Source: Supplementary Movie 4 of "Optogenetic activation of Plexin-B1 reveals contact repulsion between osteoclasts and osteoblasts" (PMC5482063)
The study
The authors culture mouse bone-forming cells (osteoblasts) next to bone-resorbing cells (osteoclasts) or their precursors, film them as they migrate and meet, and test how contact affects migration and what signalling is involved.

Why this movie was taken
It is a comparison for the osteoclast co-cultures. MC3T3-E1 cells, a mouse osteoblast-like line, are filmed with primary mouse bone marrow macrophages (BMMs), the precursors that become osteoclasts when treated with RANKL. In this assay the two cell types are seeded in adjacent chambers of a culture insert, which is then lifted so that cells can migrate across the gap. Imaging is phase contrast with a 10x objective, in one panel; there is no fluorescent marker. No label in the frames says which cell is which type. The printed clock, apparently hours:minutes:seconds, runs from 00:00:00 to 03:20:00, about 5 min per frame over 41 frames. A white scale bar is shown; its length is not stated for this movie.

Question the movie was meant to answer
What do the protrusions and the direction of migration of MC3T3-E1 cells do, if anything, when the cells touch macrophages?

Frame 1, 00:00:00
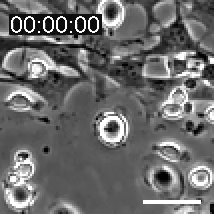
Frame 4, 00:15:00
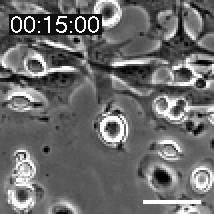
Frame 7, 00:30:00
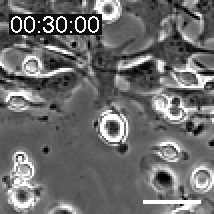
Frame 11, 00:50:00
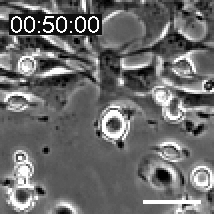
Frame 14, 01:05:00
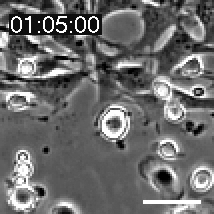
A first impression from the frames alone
A small phase-dark ringed body reverses direction, travels about one scale-bar length along the osteoblast margin and docks on the upper cluster cell. The notes do not mention this body. Seen: it is well under the diameter of a cluster cell. It drifts away from the cluster until about 45-50 min, then turns back. From about 55 min it approaches the upper cluster cell with only brief pauses, is beside it by about 2 h to 2 h 10 min, and a small ring stays on that cell as it compacts and starts to leave. Known: macrophages capture apoptotic bodies and cell fragments, and particles on a cell surface can ride retrograde actin flow or thin processes. Inferred: this could be a fragment reeled in by a thin macrophage process, cargo carried on the osteoblast surface, or a small cell homing to a macrophage. The long approach before docking is the unusual part. It sometimes looks solid and sometimes ringed, so it may sit above the focal plane.

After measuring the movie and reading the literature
Small round body moves along osteoblasts, meets cell
In one unlabelled event, a small round body about 8 µm wide drifts along the edge of an osteoblast sheet, turns round, moves about 45 µm back and stops against a rounded cell; what moves it is not shown.

What moves the body is untested, and the one coupling test that could be run was mixed. A dark process tip from the right lies within 12 µm behind the body in 11-12 of 13 frames at most thresholds but 7 of 13 at the strictest. Its steps do not correlate with the body's (r -0.04 to 0.11), and a later-time control scores as well, 11-12 of 13. Carriage by an osteoblast process is therefore only the leading guess, about 40%.

The observation itself holds for one body in this movie. It lies at the margin of the osteoblast sheet, is about 8 µm across, and has a dark ring in a bright halo. A stationary clump shifts by less than one pixel for most of the movie, so stage drift is not the cause. The body starts 15 µm from the upper cluster cell, moves 17 µm away, waits partly cut off at the image border, and returns from about 50 min: 45 µm in 90 min, with 17 of 18 steps toward that cell. Separation grows again between 95 and 105 min. At about 2 h it touches the cell. A ring then stays 10-12 µm from the cell's centre as it moves right, but is lost in frame 32. Engulfment is not resolved.

Three accounts remain. The body may be carried or pushed by a neighbour process; it may be a small living cell crawling on its own (about 30%); or a macrophage may reel it in (about 12%). The last has little support: the bright line joining them is there before the body turns, and no tether is seen, though a thin one could be missed at 10x. Movement toward one cell along one boundary does not show attraction. Nearby osteoblast texture does not move in step, and actin-driven surface transport measured on fibroblasts is about four times faster.

Movie S3, one of five opened, shows a similar ringed body meeting an osteoblast, staying with it by eye, and being joined by another rounded cell. The other four were only sampled.

The paper uses this field to show that osteoblast protrusions do not collapse on touching macrophages; this body is not marked. The nearest paper opened shows retinal glia passing dying cells to microglia. Here cell types, death and handing-on are unproven. What is left is a single, genuine, probably ordinary event.

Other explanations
1. Small living rounded cell crawling by itself along the osteoblast edge, about 30%. For: two-thirds the upper cell's diameter, reversal, persistence, elongation at frame 22, no step coupling to the process. Against: no protrusion of its own resolved.
2. Macrophage process reels in a fragment, about 12%. For: 17 of 18 steps toward the cell; a ring remains beside the cell as it leaves. Against: the bright line between them is read as an osteoblast edge halo and exists before the return (frames 8-10); no tether resolved, separation increases at 95-105 min. One target on one line makes direction a weak test, and 10x could miss a thin tether.
3. Surface actin flow, about 8%. The closest measured speed, 46.6 nm/s or 2.8 µm/min on fibroblasts, is about four times faster; nearby texture does not match. Other cells or lamellar regions could be slower.
4. Floating debris or wrong linkage, about 10%. Drift is excluded by a static clump; a continuous track with mostly good patch match argues against this, but frames 21-24 and 31-33 are weak and 5-min sampling leaves room.

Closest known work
Nearest opened: PMC10820749, zebrafish retina: Müller glia contact dying cells first and often pass them to microglia. Same: a neighbour may move a body to a phagocyte. Differs: labelled, in vivo, many events, engulfment shown.
PMC5299216 (opened): 1 µm beads carried rearward on fibroblast lamellipodia at about 2.8 µm/min; differs in size, speed and direct actin evidence.
PMC10349065 (abstract only): marrow stromal cells take up dead neutrophils. PMC6796833 (search hit only).
Left as new: only that one unidentified body travelled along an osteoblast margin and ended against a rounded cell. None of 5 searches returned a matching report, which is a limited search.

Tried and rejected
Stage drift: rejected. Co-movement with osteoblast texture by patch matching: weak (r=0.22 below, -0.15 above); the same matcher follows the body on the return (r=0.62), so it can detect motion, but windows straddle moving borders. Process-tip coupling: trend present, step correlation absent, and later-time control equally good; probability lowered from 55% to 40% for this reason. Automatic docked-ring tracking was not reliable; hand points used. A second dark body beside the lower cluster cell comes to overlie that cell and is gone by frame 12; uptake, focus or movement cannot be separated, so not counted. S2, S5, S6, S7 seen only as 8-frame overviews. In S3, co-movement with the osteoblast was judged by eye; only the body's track was measured (path 67 µm, net 30 µm, 0.89 µm/min).

